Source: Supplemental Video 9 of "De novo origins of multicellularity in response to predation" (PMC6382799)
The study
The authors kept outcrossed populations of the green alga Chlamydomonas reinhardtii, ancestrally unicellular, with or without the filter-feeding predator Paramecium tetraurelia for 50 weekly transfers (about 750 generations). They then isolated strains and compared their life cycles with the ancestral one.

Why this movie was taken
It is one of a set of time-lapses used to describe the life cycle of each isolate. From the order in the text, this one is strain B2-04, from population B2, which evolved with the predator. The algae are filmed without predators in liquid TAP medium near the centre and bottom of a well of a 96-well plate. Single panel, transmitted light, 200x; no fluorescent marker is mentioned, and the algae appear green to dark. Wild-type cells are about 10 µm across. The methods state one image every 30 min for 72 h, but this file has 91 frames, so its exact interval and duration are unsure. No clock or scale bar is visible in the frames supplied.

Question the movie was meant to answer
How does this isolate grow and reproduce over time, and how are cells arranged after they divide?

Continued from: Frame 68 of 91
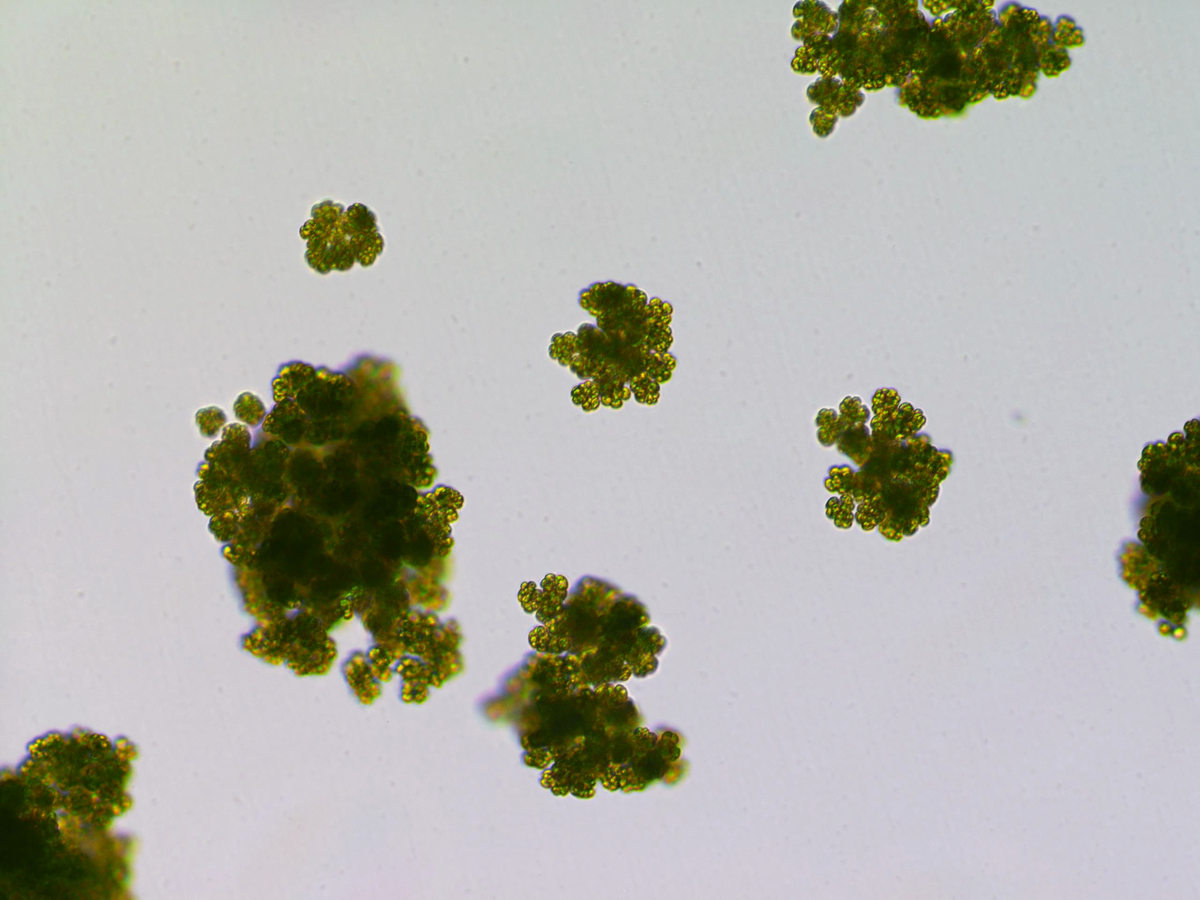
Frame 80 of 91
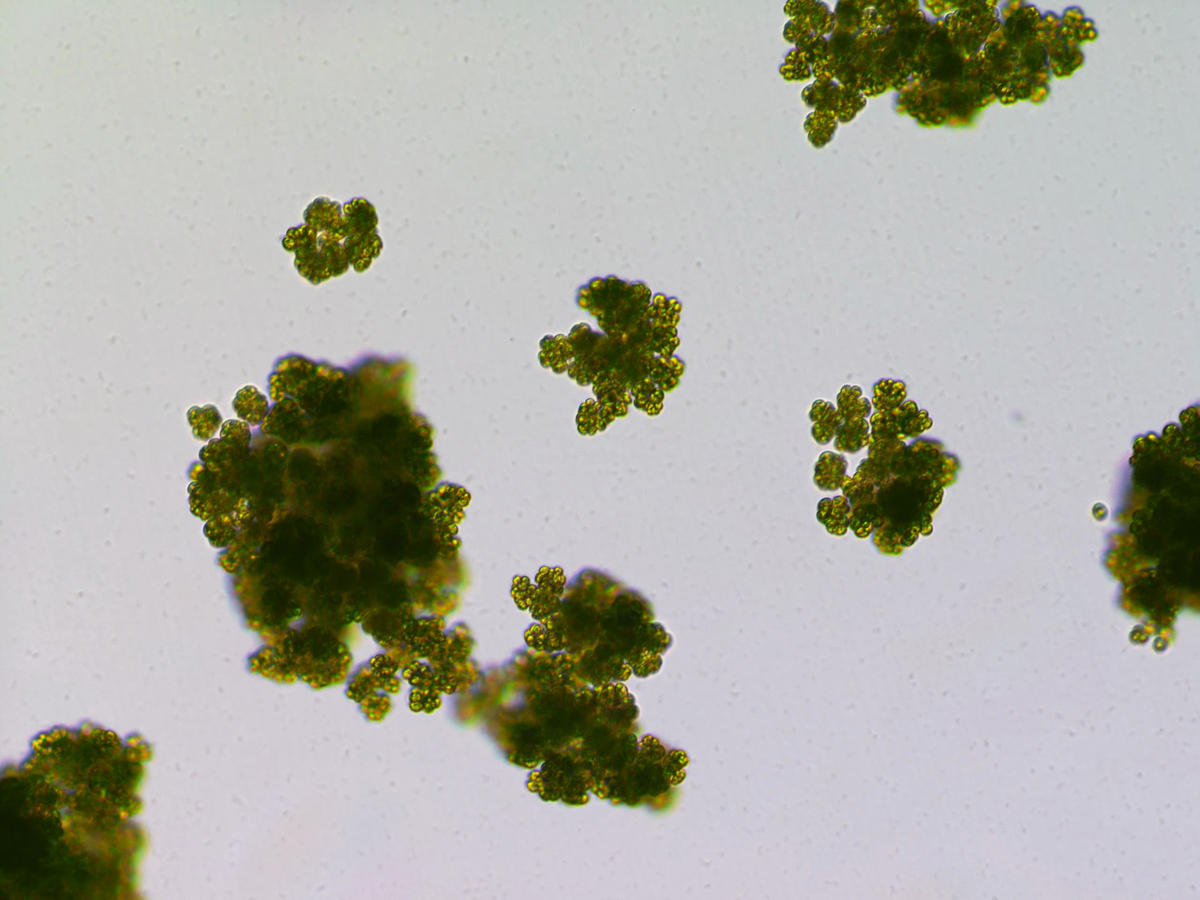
The isolate is still growing mostly by retained division, but small units now separate from one group. At the lower margin of the cluster at the right edge, a few out-of-focus cells hang clear of the mass at frames 72-73. One small body then comes into focus there by frame 75 and a second by frame 76, as expected if they drop from an overhanging part toward the well bottom. The first is already a tiny lobed packet and the second looks like a single cell. A solitary cell lies clear of the cluster's side at frame 77; it turns and shifts by about half its width by frame 78, then stays close by. These are probably propagules released after division, though the lone cell could have settled from farther away and swimming is not shown.

The founder-derived rosette widens by roughly a sixth, and its packets spread around a widening central gap, much like the early ring-like cluster. In the central rosette, a lower lobe swings outward by frame 74 but stays attached. In the other rosette, a packet in the bay swings into focus at frame 69 and then lies almost free of the mass, touching only beside its base, probably because local links yield as neighbours swell.

The big cluster and the C-shaped cluster's blurred lobe expand until they meet or overlap. Growth brings them together, and their difference in focus leaves true adhesion unproven.

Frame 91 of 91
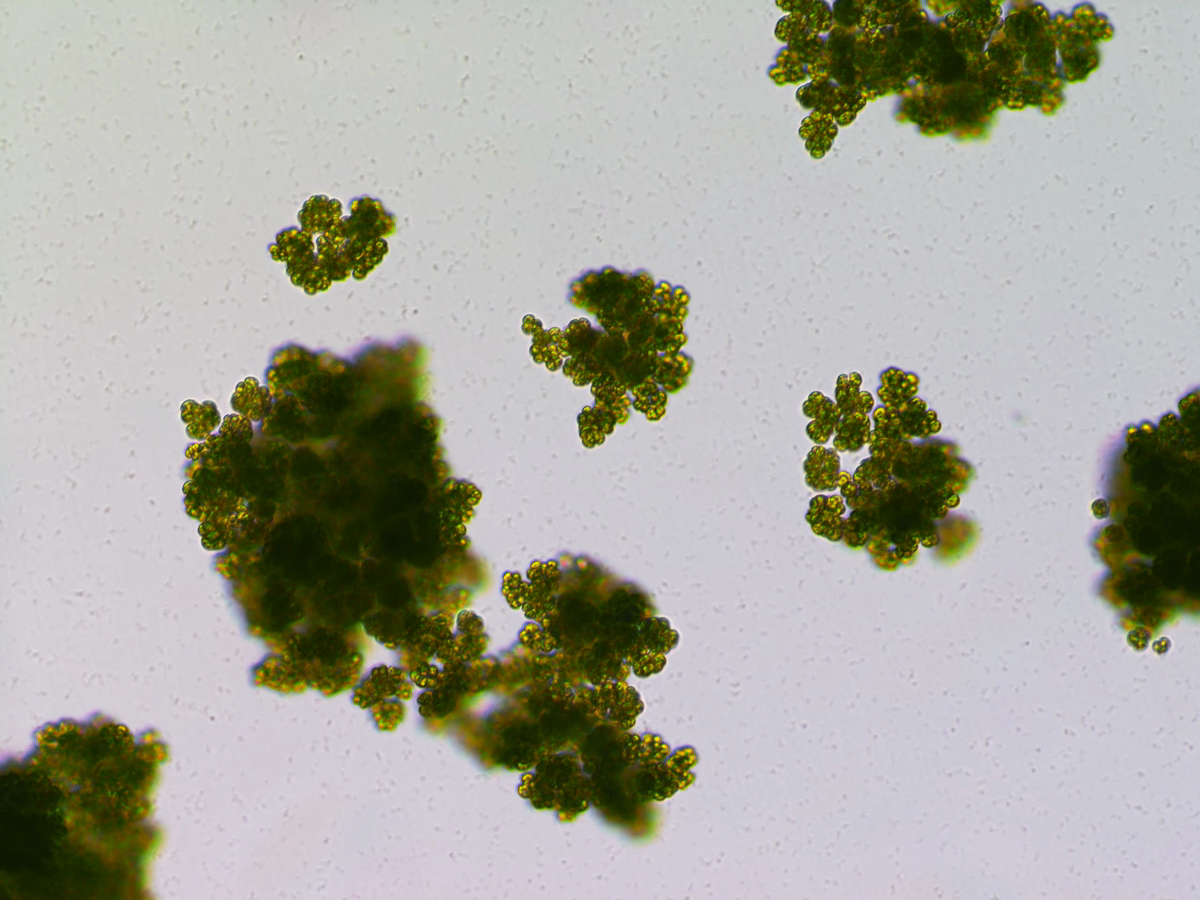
The isolate ends the movie still growing by retained division, and a new founder now repeats the opening event. The solitary cell beside the cluster at the right edge enlarges, then becomes internally divided from about frame 85 and is a small lobed group by frame 90, with its daughters held together. Of the two bodies below it, the one that looked single has also become a few attached cells. Released units thus go straight into the clonal cycle where they lie, while the cluster expands up to them, so release neither disperses cells nor rules out later contact.

The founder-derived rosette widens by roughly a quarter along its longest axis, and its packets become more distinct around the central gap. One cell has therefore built a multi-packet group without recruiting neighbours, the clearest evidence here for a clonal route that needs no predator present.

The central rosette pushes out a side branch with a small unit at its tip from frame 83, still attached. Beside the other rosette, a blurred lobe emerges from about frame 82 and enlarges, probably a packet growing or being pushed out of the focal plane. Between the big and C-shaped clusters, packets crowd together and one swings upright by frame 89, so growth can create mixed-origin contacts, though adhesion remains unproven. Complete separation stays rare.

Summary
In this *Chlamydomonas* isolate, cells grow, divide and usually keep their daughters attached, so packets of sisters build larger clusters. The solitary founder cleaves into about six visible cells between frames 3 and 7 with little added width. Its daughters then enlarge until frame 29, divide one after another at frames 30-38, and begin a third round near frame 57. Rounds thus start about 27 frames apart, some 22 hours if the file spans the stated 72 hours. By 91 the group is roughly seven times the founder's width, with a central gap. The two larger rosettes follow a similar course out of step, dividing at about 9-13 and again at 35-42.

Growth and division also strain the groups. The ring-like cluster opens between frames 17 and 19, as its cells divide, but stays joined elsewhere, and clefts widen in the rosettes by 56-68. Small bodies appear beside the big cluster from frame 36 and beside the right-edge cluster from 75, probably after release. By 91 the big and C-shaped clusters meet or overlap. Residual mother wall or matrix probably holds daughters together, but neither is resolved here; other multicellular isolates from population B2 appeared to stay within parental wall [PMC5790280].

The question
The movie largely answers how the isolate grows: clonally, from one cell to an attached group by frame 7 and a lobed, multi-packet cluster by 68-91 without gaining neighbours. Daughters lie in irregular rosettes that become packets within a branching cluster, rather than dispersing as single swimmers. In Supplemental Video 1 of the same set, by contrast, a group of a dozen or more cells breaks up between two frames into scattered single cells, so these filming conditions do not by themselves hold daughters together. Grouping persists here without the predator.

Reproduction of whole groups is less clear. Small bodies near clusters suggest release of single cells and tiny packets, but only at the right-edge cluster (72-76) are units seen hanging from the margin before lying beside it. The founder group releases nothing visible. Motile single-celled propagules are described for multicellular isolates of this experiment, released when colonies reach about 16 cells [PMC5790280]; no swimming is seen here. Exact cell numbers and attachment material remain unresolved. One strain, without its ancestor identified alongside, cannot show that predation caused this.

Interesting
1. Small units restart the cycle. The solitary cell that appears at frame 77 divides in place from about 85 and keeps its daughters, just as the founder did, and a lobed body beside the big cluster grows and then divides at 60-66. I am confident they regrow, less so that the clusters released them. Isolating and tracking them in 3D would test that.

2. Growth may fracture clusters. The ring opens at 17-19 and rosette clefts widen by 68, usually between packets, suggesting weaker links between older lineages. Confidence is moderate, because some opened contacts may never have been adhesive. Wall or matrix staining, lineage tracking and gentle shear, or treatment with the wall-digesting hatching enzyme, could locate the bonds.

3. Tiny specks, some apparently elongated, are sparse at frame 68 but about ten times more numerous by 91. Most stay where they first appear while new ones are added, so they collect on the well floor. They could be bacteria growing on acetate, shed wall fragments or settled precipitate. Bacteria might alter clumping, although the founder's daughters stayed together long before the specks became abundant. Confidence in their identity is low; DNA staining, plating, and an antibiotic-treated axenic repeat would test it.

